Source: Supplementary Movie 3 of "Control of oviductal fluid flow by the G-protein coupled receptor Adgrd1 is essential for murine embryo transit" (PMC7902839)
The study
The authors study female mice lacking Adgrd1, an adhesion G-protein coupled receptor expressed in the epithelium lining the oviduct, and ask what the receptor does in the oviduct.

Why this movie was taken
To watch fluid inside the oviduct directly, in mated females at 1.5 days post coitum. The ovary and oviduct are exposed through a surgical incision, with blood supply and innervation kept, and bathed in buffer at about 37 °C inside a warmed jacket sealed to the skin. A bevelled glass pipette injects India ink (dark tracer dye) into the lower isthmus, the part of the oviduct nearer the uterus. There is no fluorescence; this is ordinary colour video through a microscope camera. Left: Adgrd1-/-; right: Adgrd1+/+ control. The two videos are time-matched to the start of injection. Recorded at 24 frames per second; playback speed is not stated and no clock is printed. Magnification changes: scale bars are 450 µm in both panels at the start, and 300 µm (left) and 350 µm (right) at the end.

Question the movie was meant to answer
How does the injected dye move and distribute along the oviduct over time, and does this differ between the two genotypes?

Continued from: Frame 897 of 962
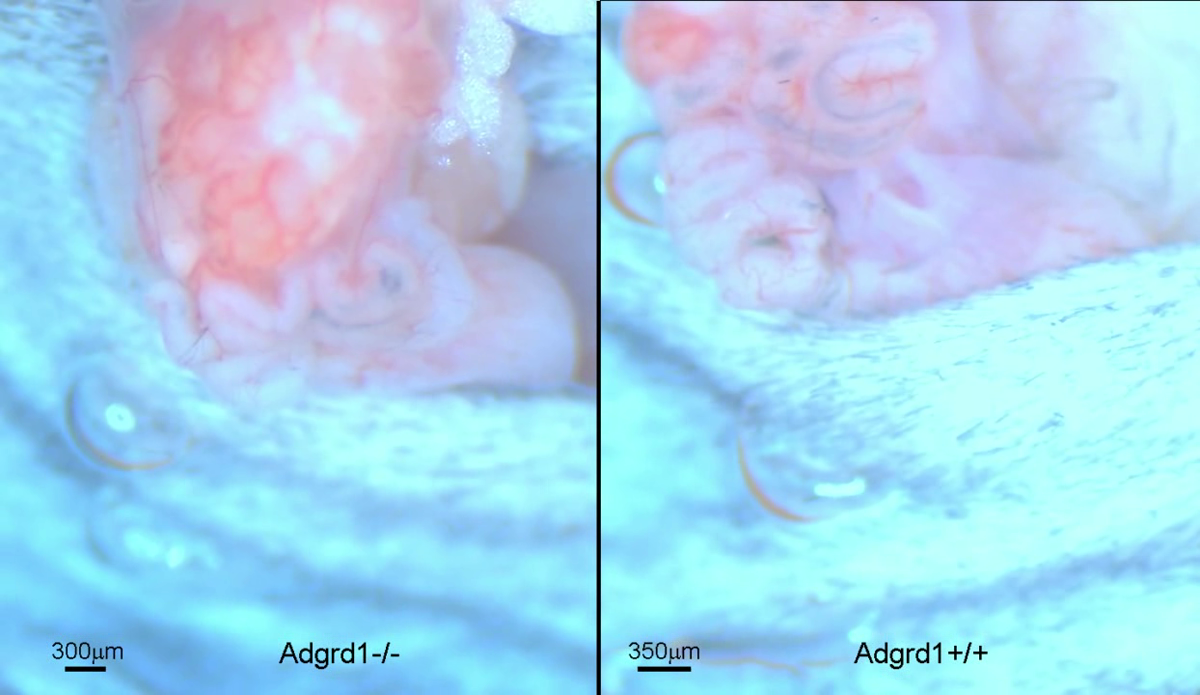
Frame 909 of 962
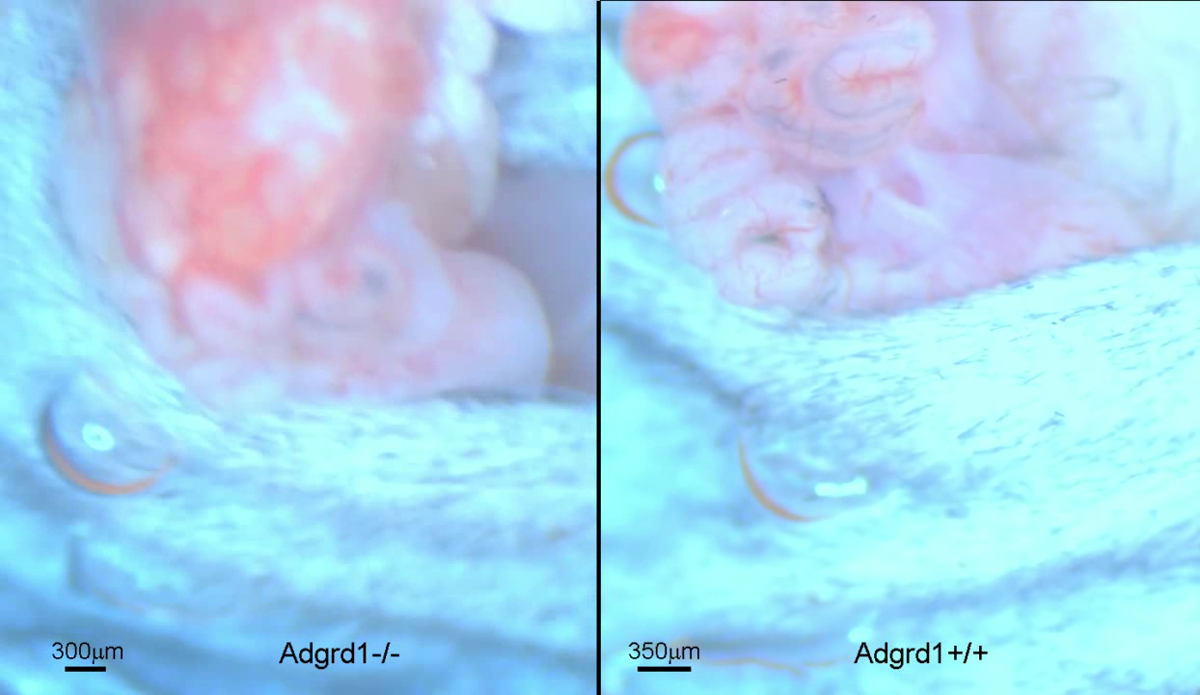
The control oviduct holds ink in its ampullary coil while the wedge loses its last ink toward the isthmus side. The U-shaped line and the outer arc keep their positions over these twelve frames. In the wedge, only a small diffuse patch remains at the isthmus-side end, and it fades slightly by frame 909 with focus steady. Muscle squeezing the segment could have pushed this remnant backward, so ovary-ward movement is not the only direction in the control. The dark centre of the puckered fold does not spread into a line, as expected for a crease.

In the knockout, the ink sits still through frame 905. A sudden jolt at frames 907 to 909 then carries the ovary, coils and rounded tissue off together and out of focus. The compact dark spot keeps its place in its coil, so the force acts on the whole organ and does not squeeze that loop. Jolts near frames 692, 772, 837 and now 907 come about 65 to 80 frames apart, near 3 s at the nominal rate. That loose rhythm fits slow, deep breaths under anaesthesia better than oviduct contraction, although it is slow for ordinary mouse breathing.

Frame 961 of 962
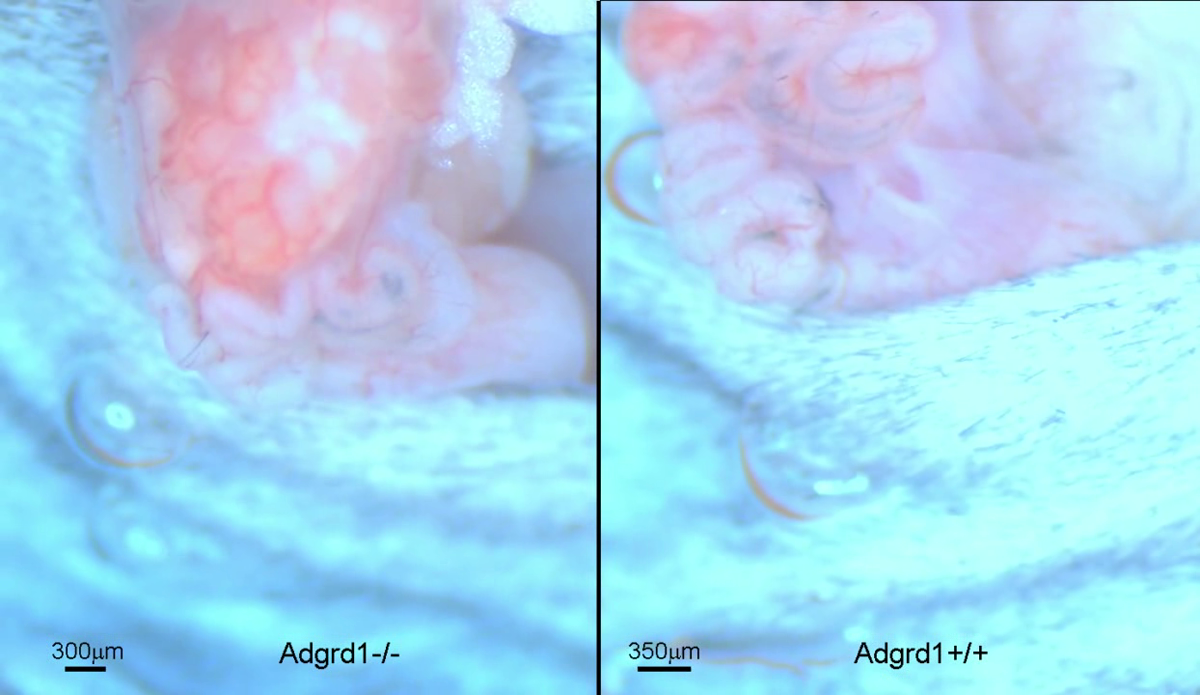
The control oviduct is still cycling ink when the movie ends. After a whole-tissue jolt near frame 918 the wedge looks empty at frame 929. A dark tip then builds up from about frame 939, with a faint streak behind it by frames 951 to 961, so this segment is refilling. The band bordering the ampullary coil also darkens, while the U-shaped line stays visible but paler. The isthmus curves remain nearly free of ink, so the refill probably comes partly from loops nearer the ovary. Ink thus ends spread from the wedge to the ampulla, exchanged to and fro by muscle with slow net advance.

In the knockout, the tissue refocuses with the compact spot and a faint line still in the ampullary coil and none in the isthmus. Ink reached this coil early, then cleared from the isthmus loop by loop without coming back. A sustained ovary-ward stream explains that order better than stalled flow. Around ovulation, wild-type mice show such a stream, with steady flow beyond the middle isthmus (PMC13128679), so the knockout may have kept it longer than normal, and it could oppose embryos leaving the ampulla. One animal of each genotype cannot decide whether Adgrd1 normally restrains it.

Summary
The oviduct moves its contents by muscle squeezing, secreted fluid and cilia. Ink reveals only their combined effect. At a nominal 24 frames per second, ink enters both isthmuses almost together (frames 19–25, about 1 s), probably largely under pipette pressure, and continues ovary-ward after the pipettes leave.

The knockout carries ink into the coil labelled ampulla by frame 49 and fills a notched, hooked stretch there by about frame 111 (2–5 s). Its isthmus then clears in order from the injection side: the nearest loop by frame 97, the zigzag curves by about 275 and the last short curve by about 350. None visibly refills. A second line in the ampullary coil darkens from about 250 to 375 while the hook's body fades. A compact spot and faint line remain at frame 961 (40 s).

The control advances in steps. One loop empties as the next fills (frames 245–261, 319–345, 412–441), and ink reaches the ampullary coil in quantity only by about 473–491 (20 s). Later squeezes also send ink back (543–563, 619–657). The cycle recurs roughly every 70–100 frames (3–4 s), which fits circular muscle contraction. Whole-organ jolts, possibly breaths, move neither genotype's ink along the lumen.

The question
The movie answers this for one pair of animals. Both oviducts move ink toward the ovary, and the injection-side loops clear in both, but the pattern differs. The knockout's ink reaches the ampullary coil within seconds and its isthmus is washed out one way (frames 49, 97, 275, 350). The control's ink takes about four to nine times longer to fill the corresponding coil and shuttles among loops in both directions (frames 261, 345, 441, 491, 563, 657, 961). This fits a stronger, sustained ovary-ward flow in the knockout and an attenuated flow, dominated by muscle exchange, in the control. Around ovulation, ink in wild-type mice moves to and fro in the lower isthmus and then steadily to the ovary (PMC13128679), so the knockout may be keeping a flow that normally subsides. Unequal injections, anatomy, tilt, focus, unknown playback speed and one animal per genotype prevent attribution to Adgrd1 from this movie alone.

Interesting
1. Control loops empty and refill in sequence, and the wedge refills while the isthmus behind it is nearly ink-free, so contraction pushes contents both ways and may rock embryos more than propel them. I am fairly sure of the exchange. Dye-intensity traces along the tube, with and without nicardipine, which stops mouse oviduct peristalsis but not cilia (PMC13128679), would separate muscle from background flow.

2. Knockout ink enters the ampullary coil quickly but then clears slowly and is not seen leaving for the ovary. The lumen may widen there, trapping ink among folds, or a stretch ahead may be closed. I have moderate confidence in a sustained stream and low confidence in a blockage. Microbead tracking on both sides of this coil at 0.5 and 1.5 days post coitum would measure flow directly; histology would show whether the lumen is closed. Beads still travel along the folds of a knockout ampulla explant in a companion movie, so failed cilia are an unlikely explanation.

3. The knockout's rounded neighbouring tissue changes outline and its vascular patch moves (frames 495–857) while the oviduct ink stays still. It could be independently contracting uterus or gut, or rolling tissue. I am unsure of its identity. Wider imaging and anatomical tracing, with local muscle-activity recording, would resolve this.

